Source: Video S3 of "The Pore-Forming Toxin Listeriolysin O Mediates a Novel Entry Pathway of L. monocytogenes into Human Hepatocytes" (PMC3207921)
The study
The authors examine listeriolysin O (LLO), a pore-forming toxin secreted by the bacterium Listeria monocytogenes, and test what it does to cultured human hepatocytes (HepG2 cell line) and whether it plays a part in bacterial entry.

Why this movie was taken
It is part of a test of purified LLO on HepG2 cells at 37°C and pH 7.4 without extracellular calcium, which cells need to reseal damaged membranes. Single phase-contrast panel (grey, no fluorescent marker shown), 100X objective; no bacteria are added. The buffer in this assay also contains ethidium homodimer, a membrane-impermeant dye whose fluorescence is shown in a separate movie. Recording starts before the toxin; 0.5 nM LLO is added after about 10 min, and filming continues for about 28 to 30 min. The printed label reads "Calcium Free" before and "Calcium Free + LLO" after addition. Methods give one image every 10 s, but the file has 115 frames, so the interval between frames here is uncertain. No clock or scale bar is visible.

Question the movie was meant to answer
Does the appearance of HepG2 cells change after LLO is added in calcium-free medium, and if so how and when?

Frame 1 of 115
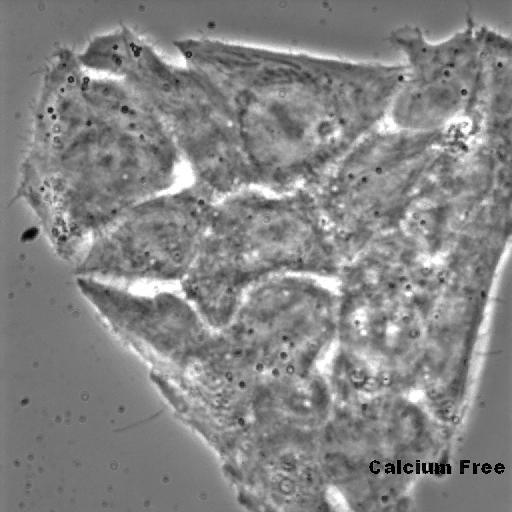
The movie follows an island of HepG2 cells, human hepatocyte-derived epithelial cells, before any toxin is present. Each cell depends on its plasma membrane to hold ion gradients, volume and cytosolic contents. LLO is known to bind membrane cholesterol and assemble into large pores; in other work, calcium entering through such pores triggers resealing. With extracellular calcium absent, that repair signal is missing, so the experiment tests how cells look when pores form and cannot be efficiently repaired.

For now the cells look intact and well spread. Their cytoplasm is dense and granular, without obvious blebs, and several nuclei can be made out, the clearest in the large upper cell, where a dark nucleolus lies inside a pale nucleus. Small, round, dark bodies in the cytoplasm are probably lipid droplets or other vesicles. Free margins end in fine filopodia or retraction fibres, while long, straight outer edges suggest actomyosin tension between adhesion points. Neighbours abut in places but are separated elsewhere by phase-bright clefts. Because cadherin adhesion needs calcium, the medium may have loosened these contacts, though one frame cannot tell this from ordinary gaps in the island. These clefts, the cell outlines and the nuclei form the baseline for judging the toxin's effect.

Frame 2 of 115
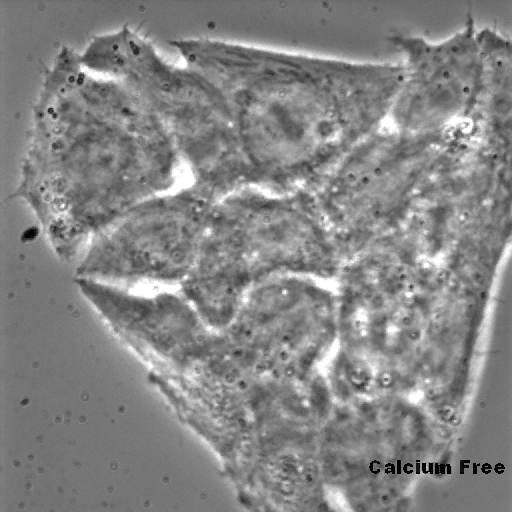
The cells are carrying on normal, energy-dependent housekeeping with intact barriers, as expected before toxin. Inside the lower central cell, the small dark bodies change in sharpness and some fade from view, but those that can be followed keep nearly the same spacing, as do the nucleus and borders. So there is little directed transport over this step, and a small change in height, either of the bodies in the cytoplasm or of the focal plane, explains most of the difference.

At the free edges, the thin lobe at the upper right has drawn in from a rounded ruffle to a narrower, pointed form, and the fine projections on the upper left cells have changed shape. This fits ongoing actin turnover. The taut outer edges, nuclei and intercellular clefts are essentially unchanged, so calcium-free medium causes no visible further separation, swelling or blebbing over this short interval.

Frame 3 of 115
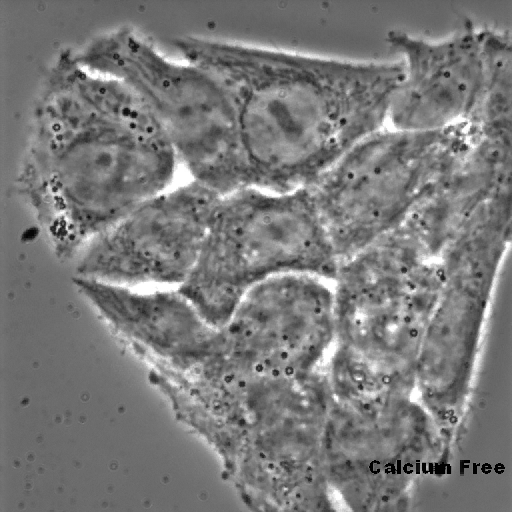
The island's cells remain intact and in a steady state before toxin. Nuclei, nucleoli, droplets and cell borders all sharpen together while the fine projections on the left margin blur, so the focal plane has probably moved up from the substrate into the cell bodies, and this is not a cellular response. The large upper cell keeps its smooth, round nucleus with an elongated nucleolus, and several neighbours now show oval nuclei too, with no sign of swelling or condensation. A narrow cell along the right edge is now distinct from its neighbour. Its border has probably come into focus, since the larger clefts and taut outer edges hold their positions and there is no clear sign of contacts opening in calcium-free medium.

The sharply outlined dark bodies fit lipid droplets, which hepatocyte-derived cells commonly store, though phase contrast alone cannot identify them. Most of those in the lower central cell reappear close to the places they held in the first frame, so they are not being carried far, and focus accounts for their fading in between.

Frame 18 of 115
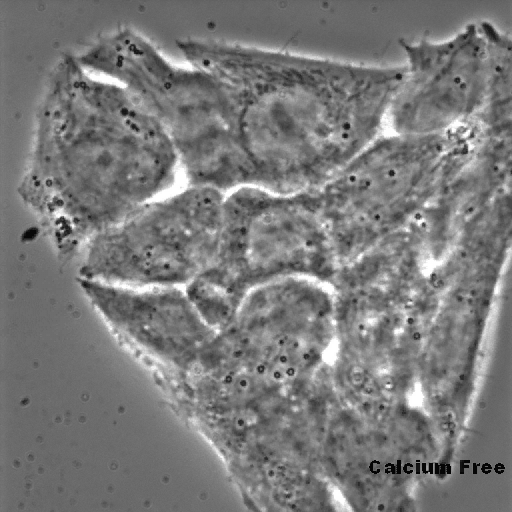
The HepG2 cells keep remodelling their borders before any toxin, probably as actomyosin tension pulls on cadherin contacts weakened by the lack of calcium. Between the two central-left cells and the large cell above, the wavy cleft becomes two smooth arches, and their facing margins round up. A small lobe where the central cell meets the lower-left cell also becomes outlined as a separate compartment. The gaps near the right-hand cells lengthen or change shape, so frame 3's view that contacts were stable needs softening, though the loosening is local and ordinary motility could also cause it.

Fine fibres now project from the outer edges, and the top-right lobe is more spiked and concave, suggesting slight retraction; focus nearer the substrate may also have exposed some fibres. Most droplets in the lower central cell keep nearly the same arrangement, while those near the large nucleus shift a short way, so transport is modest. Without blebbing or clear swelling, this mild drift is the baseline for LLO.

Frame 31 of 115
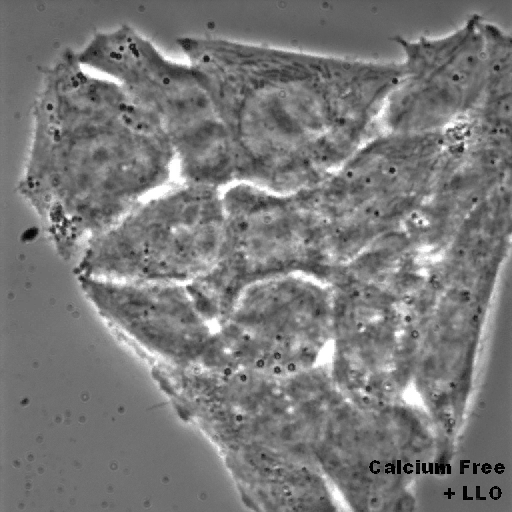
The HepG2 cells have only just met LLO, and their visible changes mostly began before it, so they belong to the calcium-free baseline. Where the small lobe's tip meets its neighbours, a bright gap opens and persists while the label still reads only "Calcium Free". The lobe narrows over the same period, and the cleft between the large upper cell and its right-hand neighbour extends along their border. Multicellular corners concentrate actomyosin pull, so cadherin junctions weakened by low calcium probably yield there first, though ordinary motility or a focus shift may contribute. The lobe now looks more like a wedge of the central cell than the separate compartment I suggested.

With the toxin label newly present, the cells remain spread, with taut edges and no clear blebs or swelling. The fainter central nucleus probably reflects focus. LLO may already be binding cholesterol, but phase contrast cannot show pores, so early permeabilization is not excluded. Toxin effects must therefore exceed this junctional drift.

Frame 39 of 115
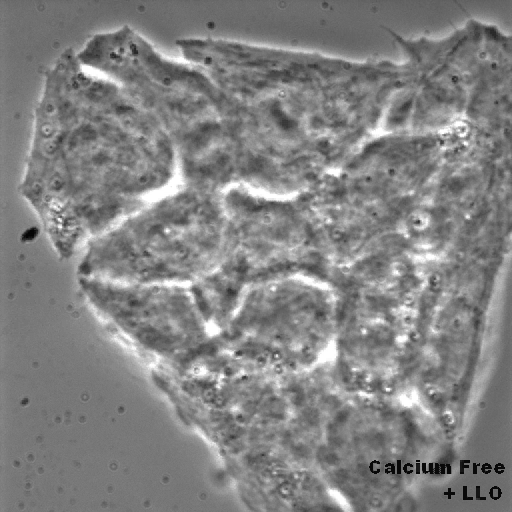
The HepG2 cells still show no visible collapse or swelling in the first few minutes with LLO, so any pores formed so far have not overwhelmed their volume control. The large upper nucleus loses its outline and the droplets turn into pale rings, but both regained their earlier appearance partway through the interval, so this is focus drift and not nuclear damage or droplet breakdown. The outer margins stay taut. The small dark bodies that come and go at the narrow corner between the left-hand cells did the same before toxin, so they do not count as LLO blebs. The actin cortex and adhesions therefore seem to hold.

The more persistent change is at the contacts. The cleft arching over the rounded lower cell extends down toward the corner gap, whereas the wedge's border with the lower-left cell, already a continuous line before toxin, opens no further and becomes fainter. This is within the pre-toxin drift, so low calcium and actomyosin pull probably explain it, although an early toxin contribution is possible. LLO may be binding cholesterol and assembling pores, with small ion leaks still compensated by pumps, but phase contrast cannot reveal either.

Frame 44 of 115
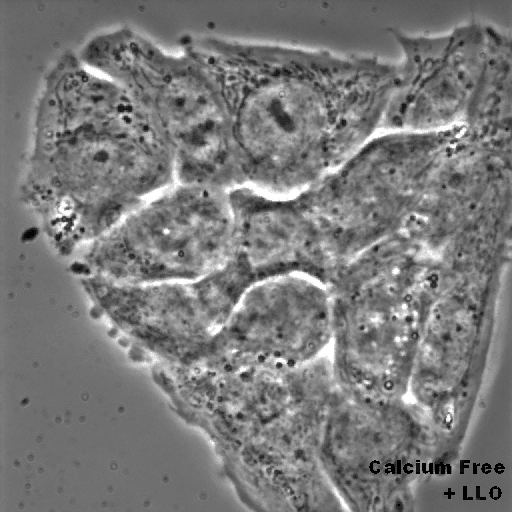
The HepG2 cells now show their first changes beyond the pre-toxin drift: one margin blebs and another pushes outward. The lower-left cell puts out a row of small, rounded protrusions along its outer edge, faint at first and then distinct. On the opposite, right-hand side, the outer margin had held its place until after toxin addition. It now advances by about a tenth of the large nucleus's diameter, adding a narrow rim free of granules. Both changes began before the latest upward focus shift, so that shift has sharpened them but did not create them. A dark body at the left-hand corner also lengthens, but such bodies came and went there before toxin.

LLO pores probably let in sodium and water while disturbing the cortex, so pressure lifts membrane where its attachment to actin is weakest; the smooth rim could instead be active spreading. Without calcium entry to trigger resealing, such damage could persist, though this movie shows neither pores nor ion flow. The nuclei remain round with distinct nucleoli, so there is no general collapse.

The wedge's border with the lower-left cell fades over several frames before the refocus and is then gone, so this contact has probably closed as the cells press or spread together.

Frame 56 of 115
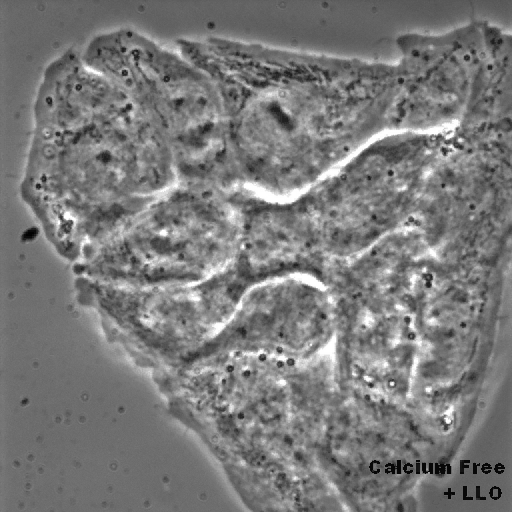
The HepG2 cells' response to LLO is changing form: the lower-left cell's blebs enlarge early in the interval, then flatten and merge into a thin, scalloped fringe. A large, round bleb likewise swells at the top-right corner of the island and subsides within a few frames. Such reversal suggests that the cortex can still reattach or pull back membrane, though lateral fusion of blebs could also contribute. It does not show that pores have been resealed. Along the right-hand side, meanwhile, the margin keeps moving outward and its smooth, granule-free rim widens, so blebbing and broad rims develop side by side in different cells.

The left-central cell now changes internally. Pale patches and a dark, nucleolus-like body become prominent in its nuclear region while the large upper nucleus is still sharp, so focus alone does not easily explain them. Ion and water entry may be altering its nucleus and cytoplasm, but dye entry would be needed to test permeability.

The cleft between this cell and its upper-left neighbour thins and fades, while the one below the large upper cell stays broad and bright. Swelling or flattening could narrow the first gap, although the late focus shift exaggerates its fading. The response is therefore uneven across the island, without general collapse.

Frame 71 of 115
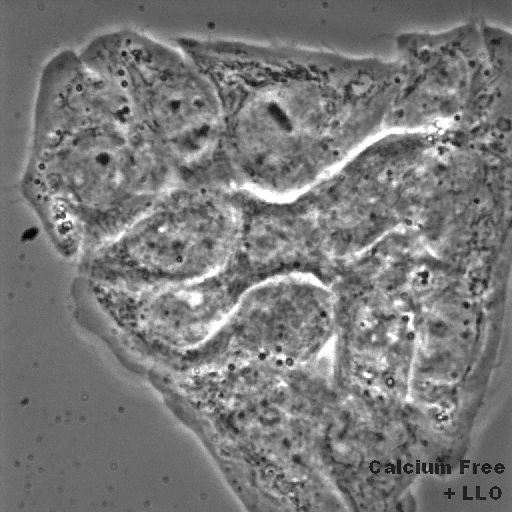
The lower-left HepG2 cell has replaced its blebbed margin with a broad, organelle-free rim. Its scalloped fringe fills into a smooth, continuous band early in the interval, then persists, widening into shallow lobes. The granular cytoplasm stops sharply at its inner edge. The rim could be a lamellipodium pushed out by actin, or a wide bleb in which pressure has lifted membrane off the cortex and fluid has filled the space; phase contrast cannot separate these. The upper-left cells gain a smooth, clear rim too, and the right-hand margin's rim goes on widening, so this edge response is shared by many cells. The rounded body at the left-hand corner disappears, so some protrusions still reverse.

Inside the lower-left cell a bright, pale body appears and more than doubles in area, probably a fluid-filled vacuole or a pocket of diluted material. In the companion ethidium recording of this field, dye rises first and fastest in this same cell over these frames. That supports failure of its membrane barrier, and it comes several minutes after the cell's first blebs.

The left-central cell's dark central body breaks into fainter patches, weakening my suggestion of progressive nuclear change. Elsewhere nuclei stay round with compact nucleoli and the clefts largely hold, so there is no visible collapse.

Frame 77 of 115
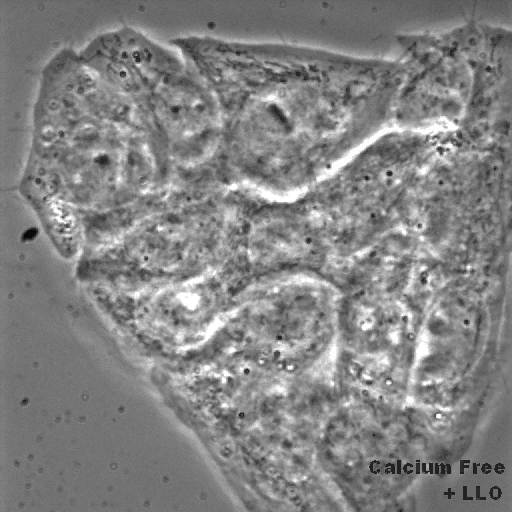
The HepG2 cells' clear rims now behave unevenly. The right-hand margin still creeps outward, whereas the lower-left cell's rim loses its crisp edge, leaving a faint shelf beside the granular cytoplasm, and the upper-left rim holds or draws back slightly. Focus is also drifting, as droplets turning from dark bodies into pale-centred rings show, but fine fibres on other margins become clearer, so the plane has probably moved toward the substrate. A firmly attached lamellipodium should stay sharp there; the lower-left rim's fading slightly favours a raised bleb or partial withdrawal, without proving either.

The bright body inside the lower-left cell keeps enlarging. In the companion ethidium recording, dye goes on climbing in this cell and begins to rise in its neighbours, although blurred light from the lower-left cell adds to the nearest of them.

Rounded outlines emerge around the upper-right and lower-right cells, while the clefts around the left-central cell and the corner gap grow fainter. Swelling through LLO pores could dome the cells and press neighbours together, but focus could produce much of this. The large upper nucleus keeps its compact nucleolus, so the cells show no general collapse.

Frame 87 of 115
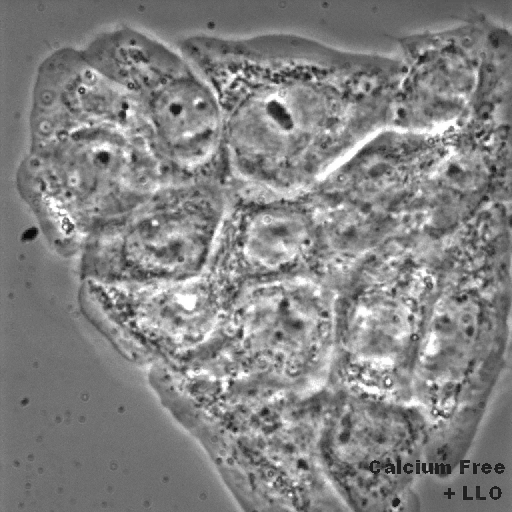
The HepG2 cells now respond across the island, with edges, contacts and nuclei all changing. The large upper cell's straight margin bows outward into a broad, organelle-free rim, the upper-left and lower-left cells become smoothly lobed, and the right-hand margin continues to advance. Pressure from ion and water entry through LLO pores, with a weakening actomyosin cortex, probably drives this; active lamellipodia remain possible.

The cleft over the rounded central cell thins, and late in the interval the left half of the cleft beneath the upper cell fades while its right half stays bright. Swelling cells may be pressing together, although a new bright line beside the left-central cell shows that contacts are also rearranging. That cell stays dark and dense while its neighbours turn paler.

Nuclear outlines and dark nucleoli emerge in many cells. An early focus shift contributes, but the contrast keeps developing afterward, so diluted cytoplasm or altered chromatin may be exposing them. The companion ethidium recording supports a real loss of barrier: dye is by now strong in the lower-left nucleus and rising in the upper-left, top-right and large upper cells, while the dense left-central cell is among the dimmest. The cells remain attached.

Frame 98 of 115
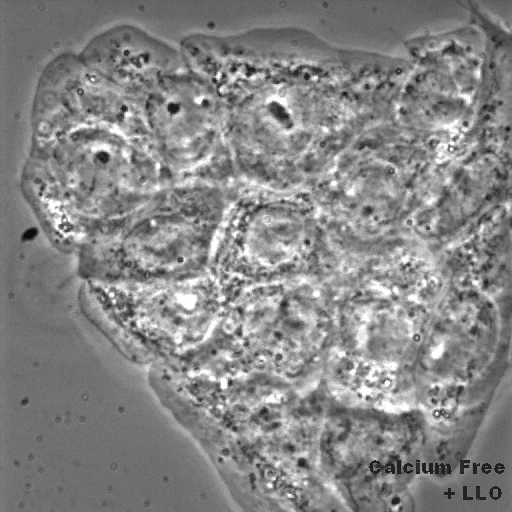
The HepG2 cells' volume and density changes deepen in the middle and right-hand part of the island, consistent with ion and water entry through unresealed LLO pores. The bright remainder of the cleft beneath the large upper cell thins steadily, then almost vanishes, leaving a faint seam. Below it, a neighbour's round nucleus and dark nucleolus emerge from granular cytoplasm over the same period. Focus looks fairly steady, so probably the swelling cells press together while diluted cytoplasm lowers the contrast at their borders and reveals nuclei. Lost contrast alone could mimic closure, so resealed junctions cannot be inferred.

The large upper cell's rim bulges further early in the interval and then stops, the right-hand margin still creeps outward, and the top-right cell's already smooth rim becomes a clearer lobe, whereas the lower-left rim barely changes. The cleft beside the dense left-central cell stays open and brightens, so contacts do not all respond alike. The large upper nucleus loses its crisp outline and its dark nucleolus begins to shrink, while the upper-left cell's nucleolus keeps its size, so a general focus change does not easily explain it. The cells remain attached without lysis.

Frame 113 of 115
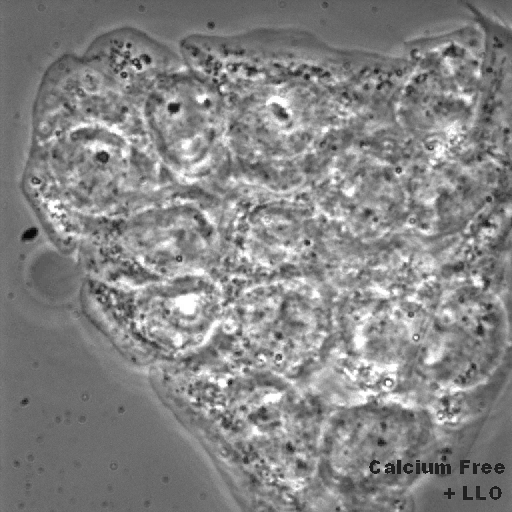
The left-central HepG2 cell, until now dense and dark, abruptly loses its volume control. The bright cleft beside it thins and vanishes, its cytoplasm turns paler and its nuclear outline sharpens, probably as water follows ions inward and swelling presses it against its neighbour. A few frames after this begins, a dark, rounded bleb bursts from the cell's narrow free corner. The bleb inflates into a large, pale, organelle-free sphere, and its contrast against the medium falls to about a quarter within five frames, roughly 100 s if each frame is 20 s. Pressure has probably torn membrane from the cortex there and driven in cytosol, which then thinned or became diluted. The shape makes a lamellipodium unlikely here.

That cleft's persistence at frame 98 therefore reflected a delayed response, not lasting resistance. In the companion ethidium recording this cell is still the dimmest of the central cells and its nucleus does not stand out, with only a weak glow in the bleb. Its pores may be few or recent, and failure of the cortex could contribute.

The dark lower-right cell likewise reveals a large, round nucleus. The large upper cell's dark nucleolus shrinks to under half its area while the upper-left cell's does not, and the companion shows ethidium collecting in it. The clear rims advance slowly, mainly on the right. The cells remain attached; phase contrast cannot show whether they are still viable.

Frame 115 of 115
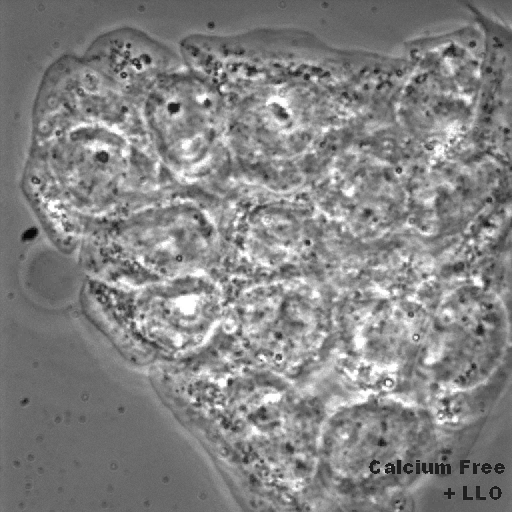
The HepG2 cells end the movie still failing to restore their volume and density. The left-central cell's bleb grows slightly and becomes paler inside, nearly matching the medium, so its contents are probably still being diluted as water follows ions inward. It does not retract, as would be expected if a contractile actomyosin cortex re-formed beneath it. The lower-right cell's large nucleus gains a brighter, more continuous outline while its neighbours stay about equally sharp. This fits continuing dilution of the surrounding cytoplasm, though a small change in height could contribute. The other nuclei, rims and closed clefts barely change.

Overall, the cells' appearance does change after LLO, from local blebbing and an advancing right-hand margin to broad clear rims, faded clefts and exposed nuclei, with individual cells responding at different times. A companion calcium-free island without toxin keeps its bright clefts and taut edges for as long, so low calcium alone does not explain this. The companion ethidium recording of this field shows dye in several nuclei by the end, so barriers have failed in many cells, which fits unrepaired pores. The cells remain attached without visible disintegration, and their viability remains untested.

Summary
HepG2 cells rely on an intact plasma membrane, ion pumps and an actomyosin cortex to hold their volume. In other work, LLO binds cholesterol and forms large pores, and in calcium-free medium it lyses more cells while toxin-removing vesicle shedding is blocked [PMC6203718]. The label changes at frame 31; if that marks about 10 min, each frame is roughly 20 s, and the remaining frames span 28 min, as described. Times below are estimates after LLO.

Before toxin, the cells stayed spread and unblebbed, while some contacts loosened and edges remodelled. The first changes were an outward creep of the right-hand margin by frames 40–42 (about 3–4 min) and blebs on the lower-left cell by frame 44 (about 4–5 min). The blebs flattened into a fringe and a clear rim by frame 71 (about 13 min), while the right-hand margin kept advancing to the end, by about a third of the large nucleus's diameter. By frame 87 (about 19 min), other straight margins had bowed outward, clefts were fading and nuclei stood out across the island. The left-central cell paled from about frame 103 (24 min) and inflated a large bleb at frame 108 (about 26 min) that persisted to the end. Ion and water entry through unrepaired pores probably explains this, but was not measured. The cells remained attached.

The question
Yes, the HepG2 cells' appearance changes after LLO. Frames 1–31 give the baseline: taut edges, bright clefts and few distinct nuclei, with only mild junctional drift. The right-hand margin moves and local blebs appear at frames 40–44, fringes and rims at frames 56–71, and island-wide lobed margins, fading clefts and exposed nuclei at frames 87–98. The large bleb and further nuclear changes come at frames 103–115.

The movie answers how and when clearly in sequence, but exact minutes are uncertain and focus drifts. Alone it has no control, but companion movies help. A calcium-free island without toxin keeps its edges and clefts throughout. Without ethidium, calcium-free cells given the same LLO dose still pale and balloon, so the dye is not needed. An island given 0.5 nM LLO and not labelled calcium-free ruffles at its margins but does not turn pale or balloon, which fits protection by calcium; each condition is a single field. The ethidium recording of this same field shows dye rising in the lower-left cell from about frame 65 (11 min) and in others from about frames 70–79, so many barriers failed. Death was not tested.

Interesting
1. Neighbouring cells respond at different times, and blebbing does not simply report dye entry. The lower-left cell blebs several minutes before its dye rises and is the first to stain, whereas the left-central cell balloons near the end while still among the dimmest. Cells may differ in bound toxin, pump capacity, calcium-independent repair or cortical strength. The asynchrony is fairly certain; its cause is not. Labelled LLO, dye entry and volume could be tracked in each cell.

2. Early blebs flatten into a fringe and then a broad organelle-free rim, whereas the late bleb inflates into a persisting sphere. The right-hand margin forms its rim without a visible bleb stage. The cortex may first recapture membrane, then lose that ability, though the rims could be lamellipodia. Confidence is moderate. Actin and membrane reporters, with Arp2/3 or myosin inhibitors and osmotic protectants, would separate these.

3. Nuclei become conspicuous, and the large upper cell's dark nucleolus shrinks to under half its area between frames 92 and 107 while the upper-left cell's keeps its size. In the companion recording ethidium collects in both. Diluted cytoplasm may expose nuclei, while altered ions reorganize chromatin and nucleoli. Confidence is moderate for the exposure and low to moderate for the nucleolar change, because a local height change is not excluded. Confocal stacks with histone and nucleolar markers, plus matched ionic or osmotic shifts without toxin, would test it.

